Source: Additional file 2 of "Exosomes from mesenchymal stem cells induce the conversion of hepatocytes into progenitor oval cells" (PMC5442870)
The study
The authors isolate primary hepatocytes from Balb/c mouse liver by two-step collagenase perfusion and culture them on type I collagen-coated dishes. They test whether factors released by mouse bone marrow mesenchymal stem cells (MSCs), collected as conditioned medium or exosomes, affect the hepatocytes' shape and marker expression.

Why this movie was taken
It is the control for a companion movie of hepatocytes in MSC-conditioned medium. Here the hepatocytes receive fresh control medium (low-glucose DMEM with 0.5% serum and antibiotics/glutamine) that has not been exposed to MSCs. Single panel, grey-scale transmitted light (looks like phase contrast; the paper does not name the mode), with no fluorescent marker. The black side bands are not part of the image. The cells were kept in a chamber with controlled temperature and humidity and 5% CO2. The opening label reads "Control medium 0~12 days". The frame interval and scale are not given; many frames are duplicates (about 144 distinct).

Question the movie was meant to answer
What happens to the shape and size of primary hepatocytes, followed over 12 days in control medium?

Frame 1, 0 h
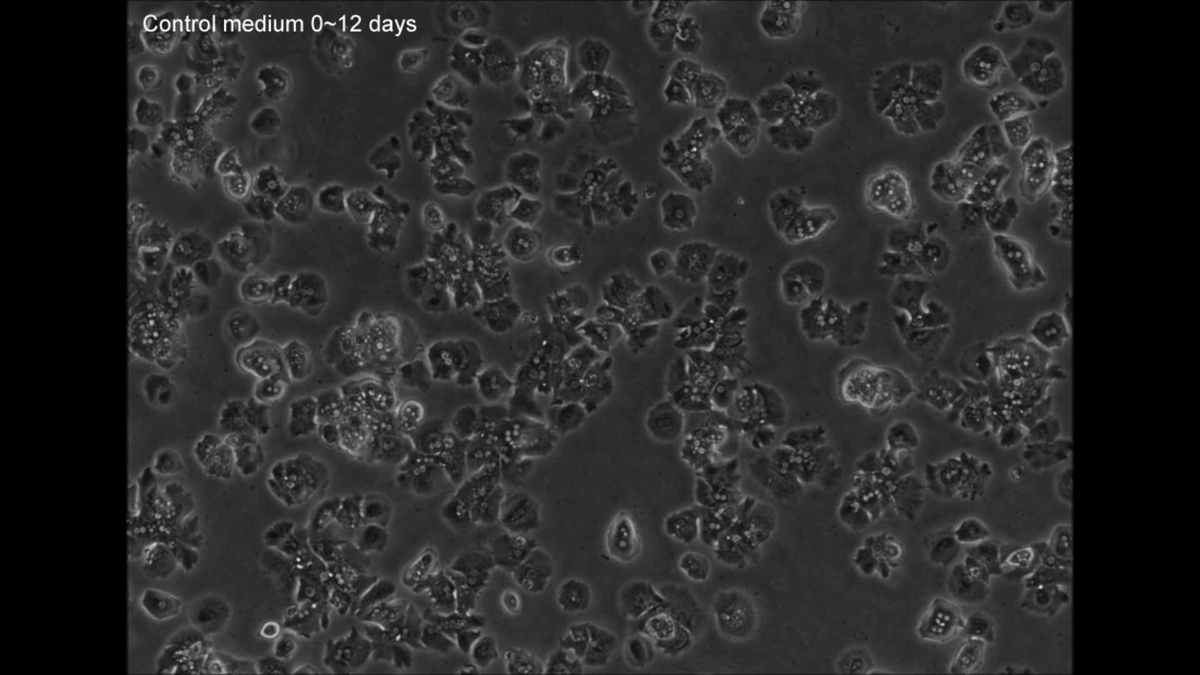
These are primary mouse hepatocytes, the liver's main metabolic cells, removed from their plates and sinusoids by collagenase and now re-anchored on type I collagen. In the liver, each is a polygonal, often binucleate epithelial cell: E-cadherin junctions hold it to its neighbours, tight junctions seal bile canaliculi between them, and its basal faces meet sinusoidal blood and matrix. In culture, integrins grip the collagen and actin spreads the cell. Known from other work, flat stiff collagen without liver-specific signals tends to make hepatocytes flatten, lose polarity and dedifferentiate, or die. This control asks how far their shape and size drift over 12 days in low-serum medium lacking MSC-released factors.

At the start, most hepatocytes have attached and partly spread, alone or in small islands, with wide bare collagen between them. Many are still compact and polygonal with round nuclei, and bright borders between some neighbours suggest cell contacts, though canaliculi cannot be confirmed without a marker. Ragged, notched margins suggest uneven adhesion or partial retraction. Refractile droplets fill many cells, probably lipid or vacuoles, and may reflect isolation stress. A few rounder, haloed cells are thicker and less spread; they could be poorly attached or dying, which one frame cannot tell.

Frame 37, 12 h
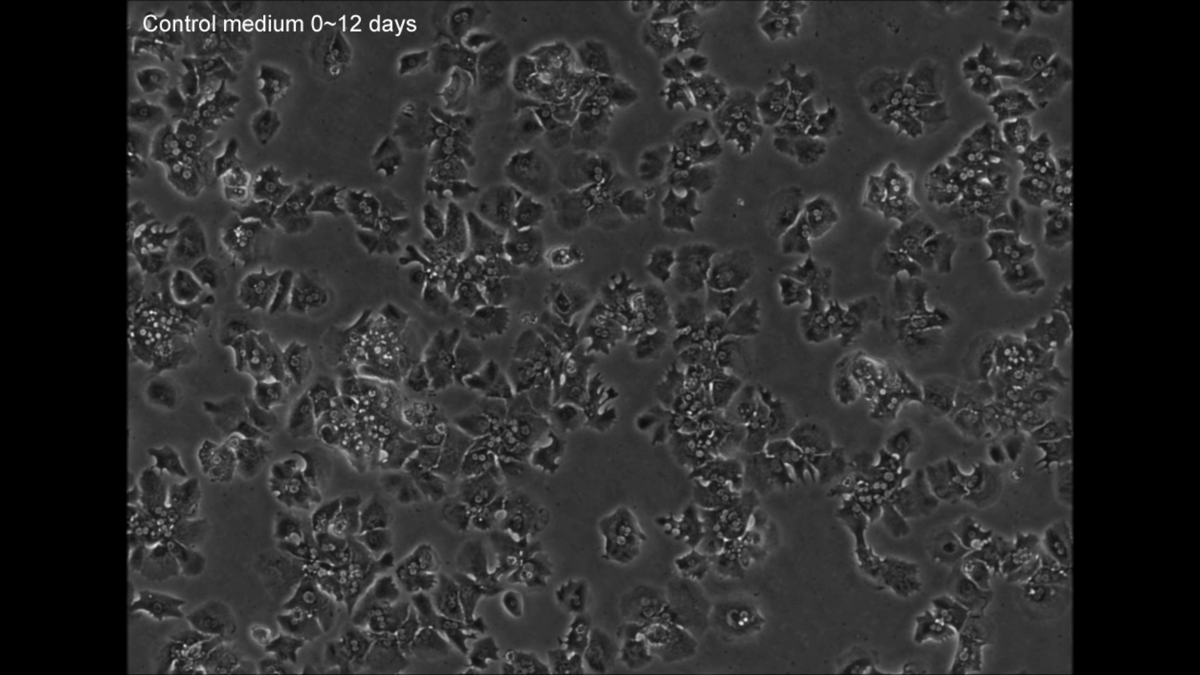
Over these 12 h the hepatocytes continue to spread on the collagen and settle into islands under tension. Most of the thick, haloed cells were late spreaders rather than dying: they flatten, lose their halos and take on angular outlines. The round cell beside the large droplet-rich cluster stays rounded for about 6 h, then flattens within a few hours. A few small refractile cells have still not spread.

Island margins become spikier, with concave arcs between points. This fits actomyosin pulling the edge inward between integrin adhesions, probably while actin-driven protrusions extend elsewhere. In the lower right, a cell that begins alone reaches up to the droplet-filled island above it, meeting it at about 6 h. By 8–12 h its body spreads away again, drawing the new junction into a thin strand that holds, so contacts form quickly and soon bear load. Sharper bright borders within islands suggest tightening contacts; canaliculi or raised edges could look similar.

Small gaps narrow but the larger bare areas persist, with no clear division, so spreading and rearrangement explain the added coverage. Droplets remain abundant.

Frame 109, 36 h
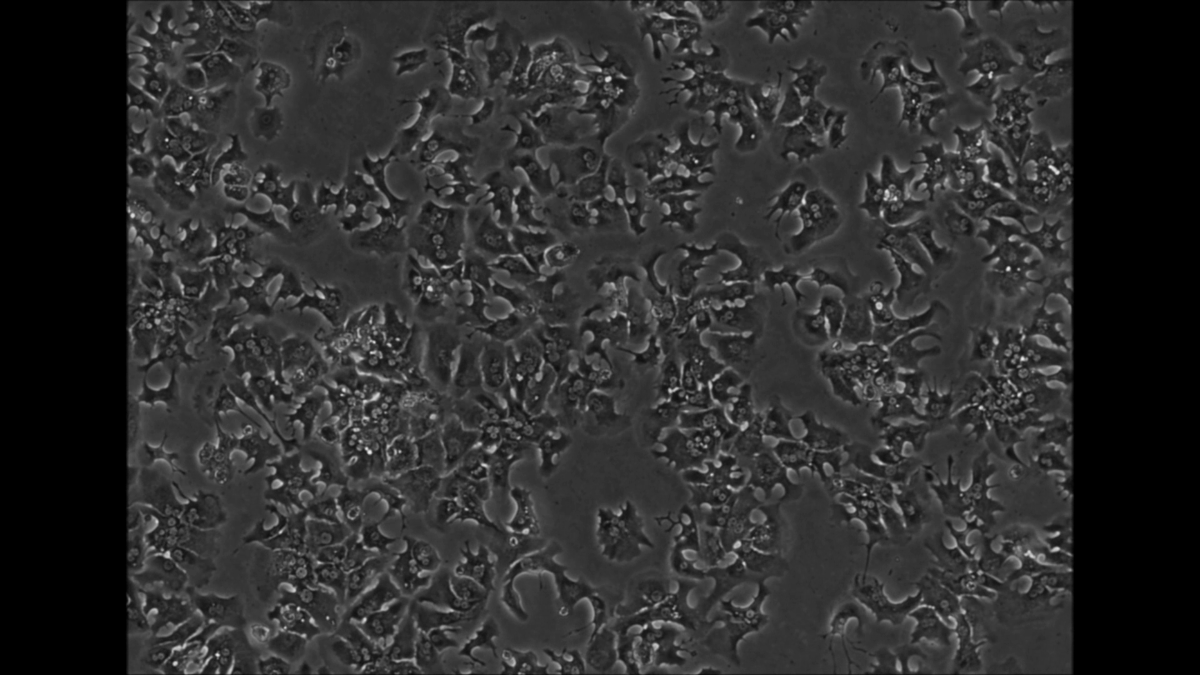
The hepatocytes now shift from spreading to pulling themselves into arms and deep bays, with many islands joined into an open network. A few cells already carry a rounded, bright-edged notch by 12–16 h, but most margins stay merely spiky until about 20 h. From about 24 h the concave arcs deepen widely into rounded, smooth-edged bays, some almost enclosed between neighbours. Probably actomyosin cables contract along the free edges while integrin adhesions hold the tips, and cell contacts keep the islands joined. The smallest bright ovals could instead be blebs, vacuoles or swollen canaliculi.

Some cells send out long, thin processes, and a spindle-like cell appears beside the droplet-rich cluster by 32–36 h. This fits early loss of compact epithelial shape, as in known dedifferentiation on collagen, but stress-driven retraction could look similar, and a few non-parenchymal cells may be present.

Death is not widespread: most cells stay attached, including the lone cell in the central gap, and the haloed cell near the centre has flattened somewhat. Droplets persist, and the larger gaps are not filled.

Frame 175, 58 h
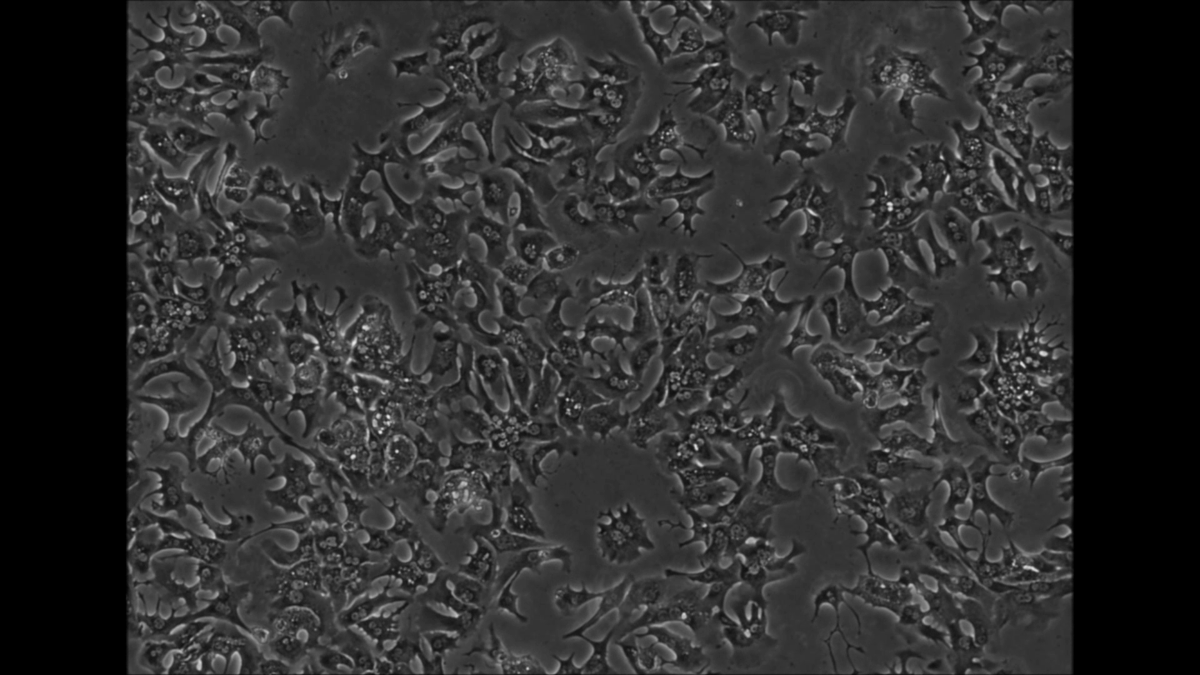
The hepatocytes keep losing compact epithelial shape: the bays widen and lengthen, leaving many cells as narrow, star-shaped or spindle bodies joined by arms. Sustained actomyosin pull between fixed adhesions probably drives this, gradually rather than in one collapse. Many larger ovals now open into or match the bare collagen, which favours gaps over blebs or vacuoles; the smallest remain uncertain.

Left of the droplet-rich cluster, the thin process seen earlier thickens and lengthens into a long strand by 55–58 h. Elongated cells also reach into the gap along the lower edge. This fits dedifferentiation towards a more mesenchymal shape, although spreading non-parenchymal cells could look alike.

A granular, bright mound develops below the cluster from about 47 h and persists, and a similar one forms in the upper right island. These cells may be contracting, overlapping or dying. Loss is still limited: the lone cell in the central gap remains attached and spiky, and polygonal, droplet-filled islands survive.

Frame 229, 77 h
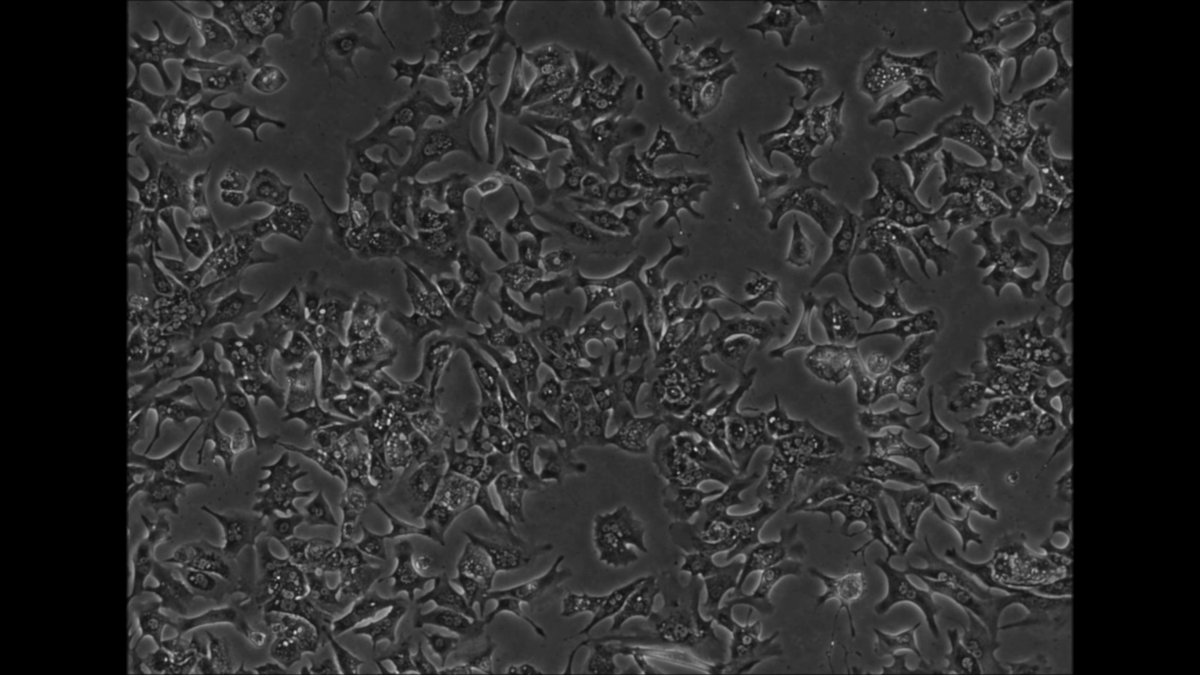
The hepatocytes move from stretching in place to rearranging: some adhesions let go while cells extend elsewhere. Between the two gaps at the upper left, the bridging arms thin to a single thread by about 72 h and part by about 74–75 h. The gaps join, and one side keeps a long, tapering process. Probably traction exceeds adhesion at a few contacts, or those contacts are disassembled. Many rounded bays open into angular spaces, and more cells become triangular or spindle-shaped.

In the lower right gap, a granular cell that was spread between neighbours at 64 h lets go and rounds by 68 h into a ruffled mound, so it contracted in place rather than moving in. The whole field jumps at about 67 h, so a medium change or pause may have helped release it. In the upper right gap, slender cells extend from about 70 h, which fits rising motility during dedifferentiation, although non-parenchymal cells remain possible.

The granular mound below the droplet-rich cluster flattens by 64–67 h into a polygonal, bright-edged cell, so it was probably contracted or overlapping rather than dying. The large droplet-filled island at the right loses its long branched processes and gains a smoother edge. Polygonal groups persist, as does the lone central cell. Neither widespread death nor clear division is visible.

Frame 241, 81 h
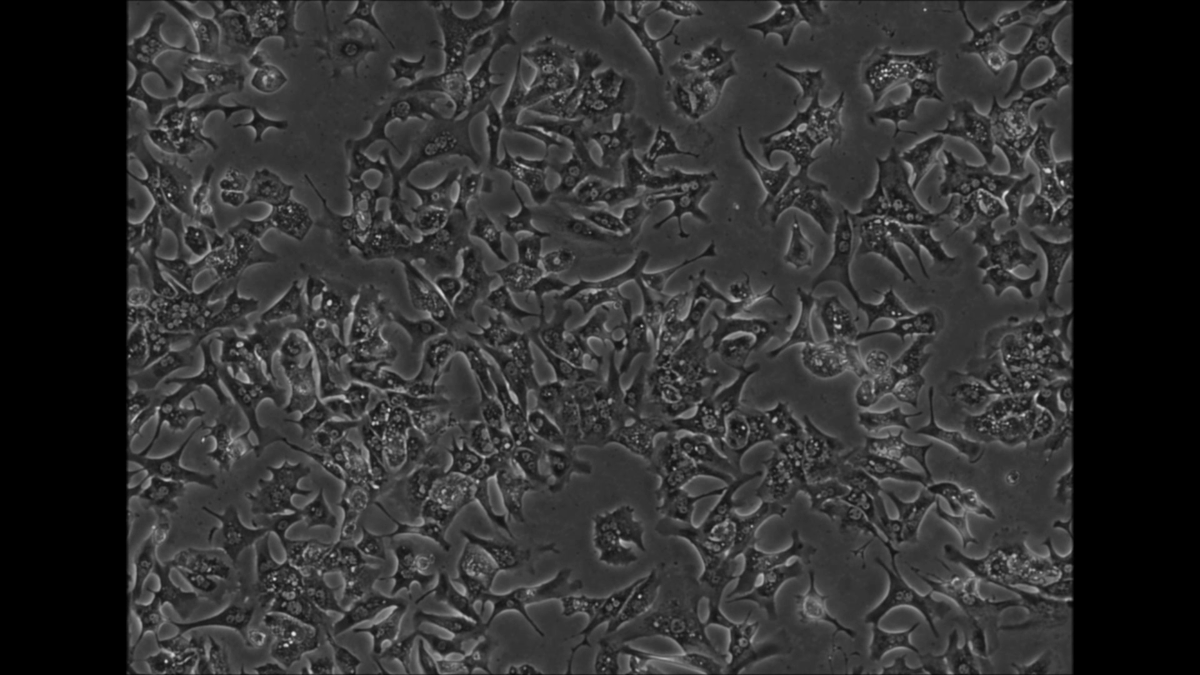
The hepatocytes keep exchanging adhesions, some cells extending while neighbours let go. In the lower right, a thin sheet between the droplet-filled island and its neighbours pulls back by 79 h, leaving a ragged edge as the gap opens upward. By 81 h the island's droplets look more tightly packed. Actomyosin contraction after adhesion release probably explains this.

By 79 h, a cell near the centre has sent a long process into the upper right gap. The ruffled cell in the lower right gap barely moves until 79 h, then shifts toward the lower left by 81 h, becoming smaller, with processes above and below. This supports true motility, or a pull towards its remaining adhesions.

The small bright, haloed cell in the upper central island did not detach: by 79 h it has flattened again, keeping its two refractile spots, and by 81 h it is drawn to one side. Its bright rounding was a brief contraction, with no daughter pair. The lone central cell becomes more deeply notched but stays attached. Overall coverage changes little, so remodelling, rather than large-scale loss or growth, dominates.

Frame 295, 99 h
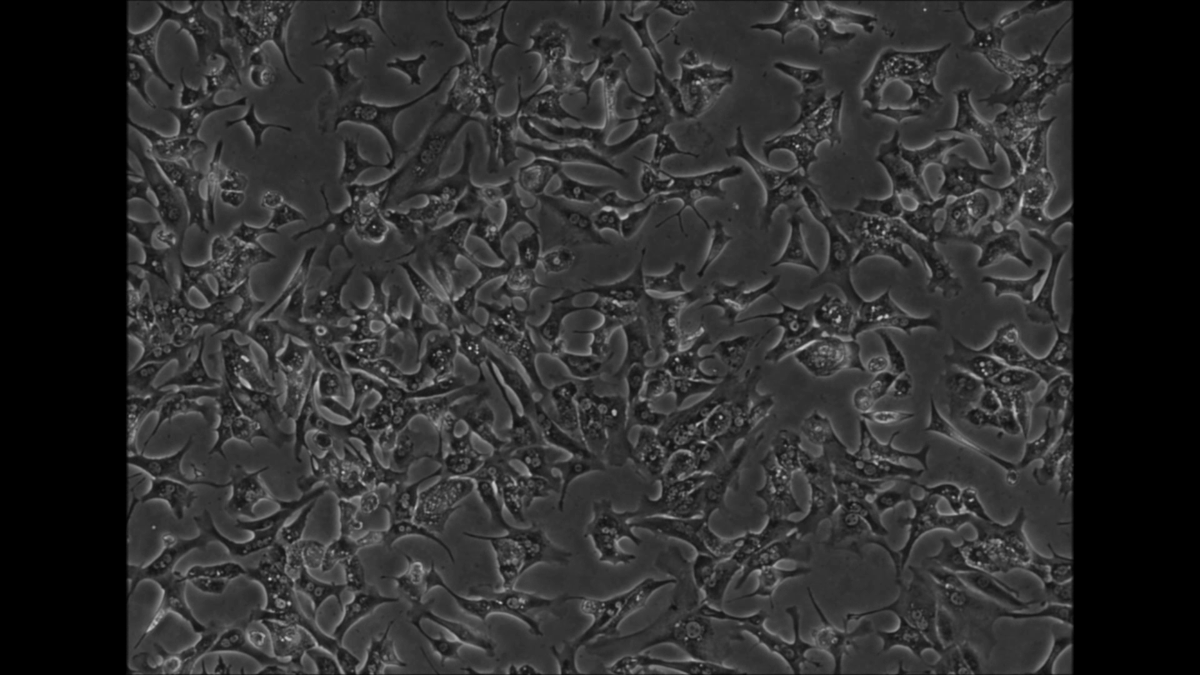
The hepatocytes now elongate and rearrange more strongly, with broad, thin cells and long spindles threading between the remaining polygonal groups. In the upper left, cells stretch into long processes and a flat band. Below them, from about 90 h, neighbours fan into the left gap, partly filling it. Sustained traction plus new protrusion probably drives this, consistent with dedifferentiation, although activated stellate or other non-parenchymal cells could contribute.

In the lower left, a deeply scalloped cell loses its notches stepwise and narrows by 99 h, while a slender cell or process extends alongside it. Its points were probably adhesion sites that released one after another.

The tightly packed, droplet-filled island at the right loosens into flatter cells with clear borders and fewer visible droplets, so its packing at 81 h was reversible contraction; lipid use or spreading could explain the droplet change. The lone central cell shrinks in area but survives, now nearly touching a neighbour. No clear division or mass death is visible.

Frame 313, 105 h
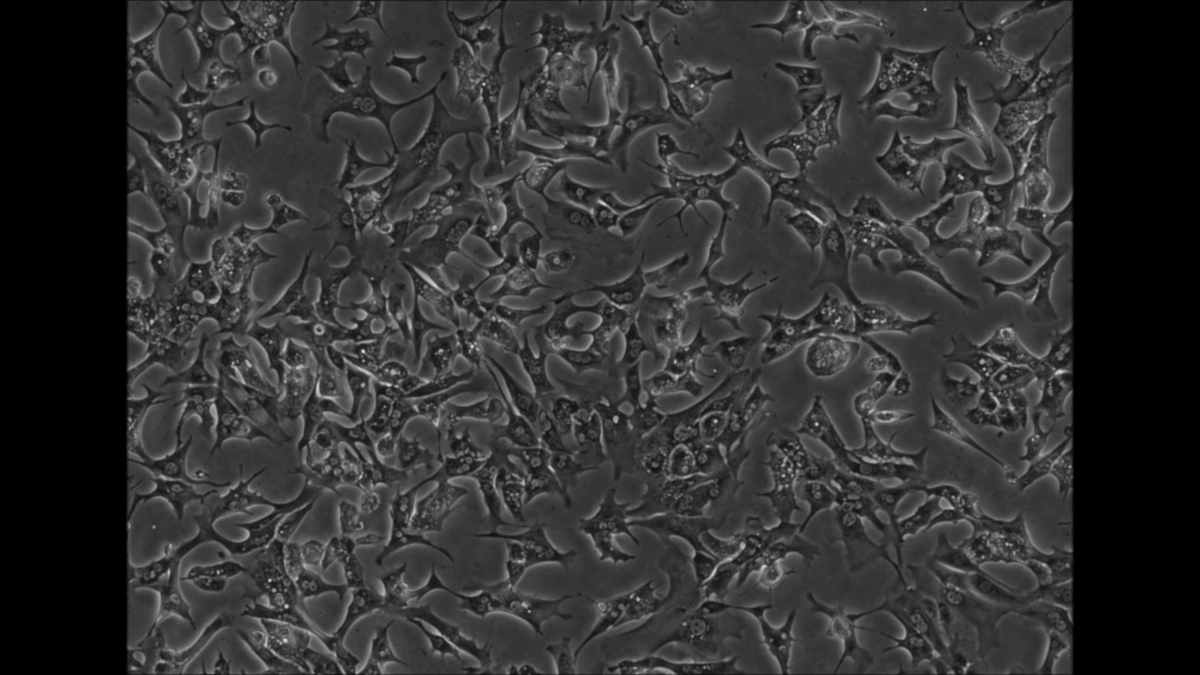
The hepatocytes keep trading adhesions, so the culture remodels without a clear gain in cover. In the upper right, cells around a nearly closed round hole draw its rim inward, reducing it to a crescent by 105 h; protrusion, purse-string-like actomyosin contraction, or both could do this. Nearby, one cell extends a long tapered process into the gap, and another becomes a narrow spindle by 103 h, supporting the drift from compact epithelial shape.

Other cells release: the fan in the left gap withdraws its leftward processes by about 103 h, so that spreading was partly reversible. A large droplet-filled cell right of centre changes from polygonal to a smooth oval. Contraction after losing side adhesions is likely; pre-mitotic rounding or early death cannot be excluded, though no daughters appear.

A raised, granular cell in the lower left flattens from about 103 h, which argues against its dying. The central lone cell survives and now seems to touch its neighbour.

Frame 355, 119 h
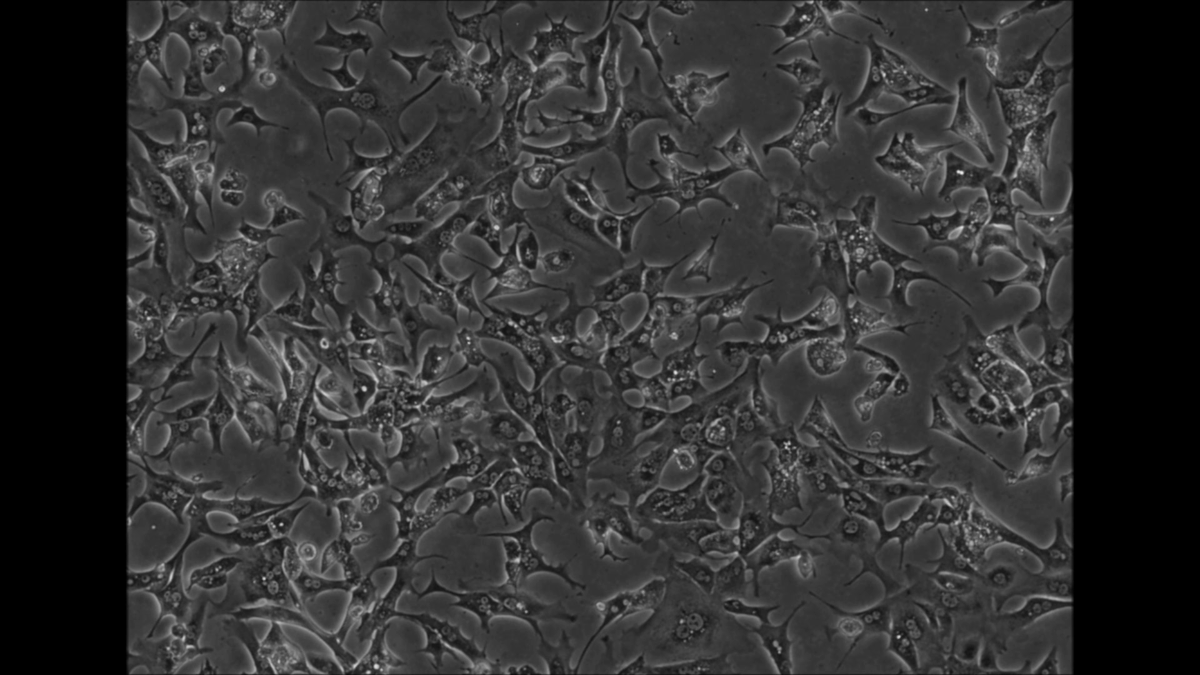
The hepatocytes keep breaking contacts in some places while flattening in others, which widens the range of cell shapes. Right of the centre, the bridge across the upper gaps gives way by about 116 h and one cell draws back into a compact form; nearby, a tapered cell pulls free of the group below and is an isolated triangle by 119 h. Below the smooth oval cell, a chain of cells also loses its lower connection and shortens by 116 h. The refractile spindle beside it collapses at the same time into a small refractile body next to the cell below, so it did not flatten; release with contraction or death fits. Sustained traction on weakening adhesions would explain these breaks.

In the left island, several small bays merge by about 116–119 h into one lobed gap, while a long, slender process grows below it from about 112 h. Elsewhere, very broad, thin cells spread, notably along the lower edge and into a bay at the lower right, continuing the drift from compact epithelial shape.

The oval cell stays rounded throughout, without daughters, so normal mitosis is now unlikely; persistent contraction or slow decline fits better.

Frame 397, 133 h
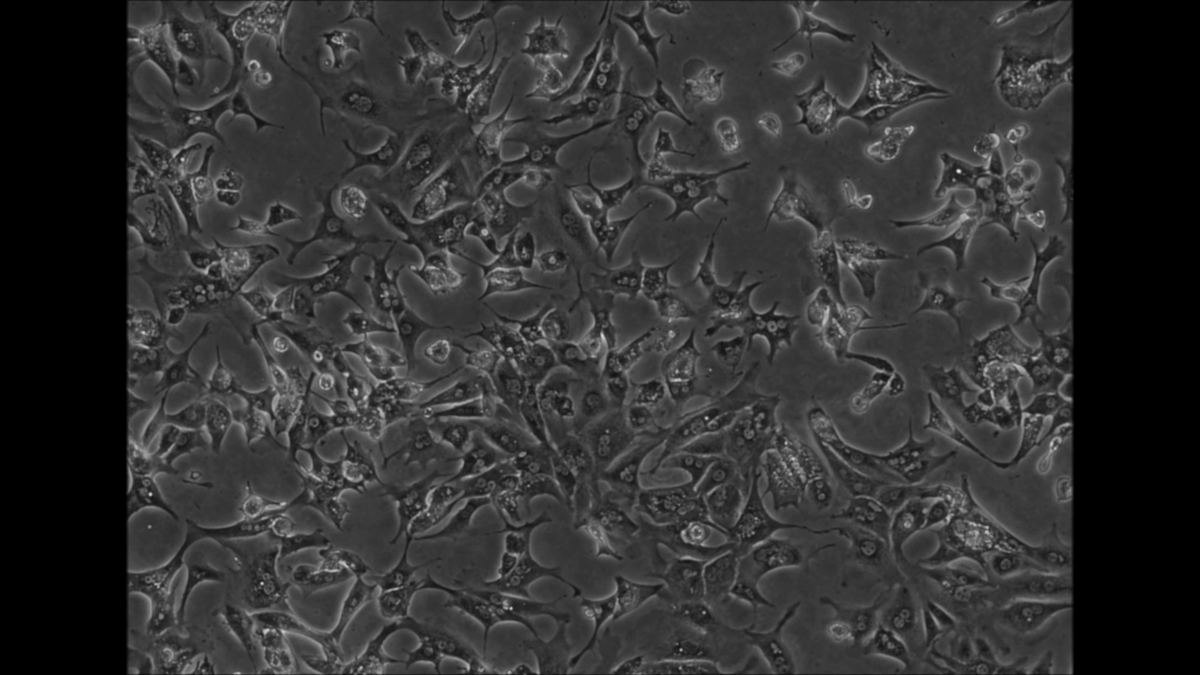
The hepatocytes remodel gradually until about 131 h; then, in the upper right, many lose their hold on the collagen almost together. By 133 h, stretched cells there have shrunk, rounded or disappeared, leaving refractile bodies, and smooth, apparently bare area rises from about 24% to 32% in one step, while the lower centre stays at 11–12%. The whole field jumps at this step, as at 67 h, so a medium change or pause may have sheared off weakly held cells or hidden a slower loss. Without a viability marker, rounding alone cannot prove death. Contraction is not always a warning: a cell in this area grows a granular, bulbous tip from about 126 h, yet by 133 h a flat, three-pointed cell occupies its place.

In the lower centre, a very broad, flat cell, apparently binucleate, very probably divides. Its nuclear outlines vanish by 126 h and it retracts sharply by 129 h. By 131 h two equal dark bodies face each other across a straight bright line, and by 133 h they have moved apart. Binucleate hepatocytes can divide into two mononucleate daughters (PMC8534039), so flattened cells may still cycle, although a non-parenchymal cell is possible. Neighbouring broad polygonal groups hold on.

The smooth oval cell loses its round form by 124 h, apparently merging into the island above, which favours reversible contraction.

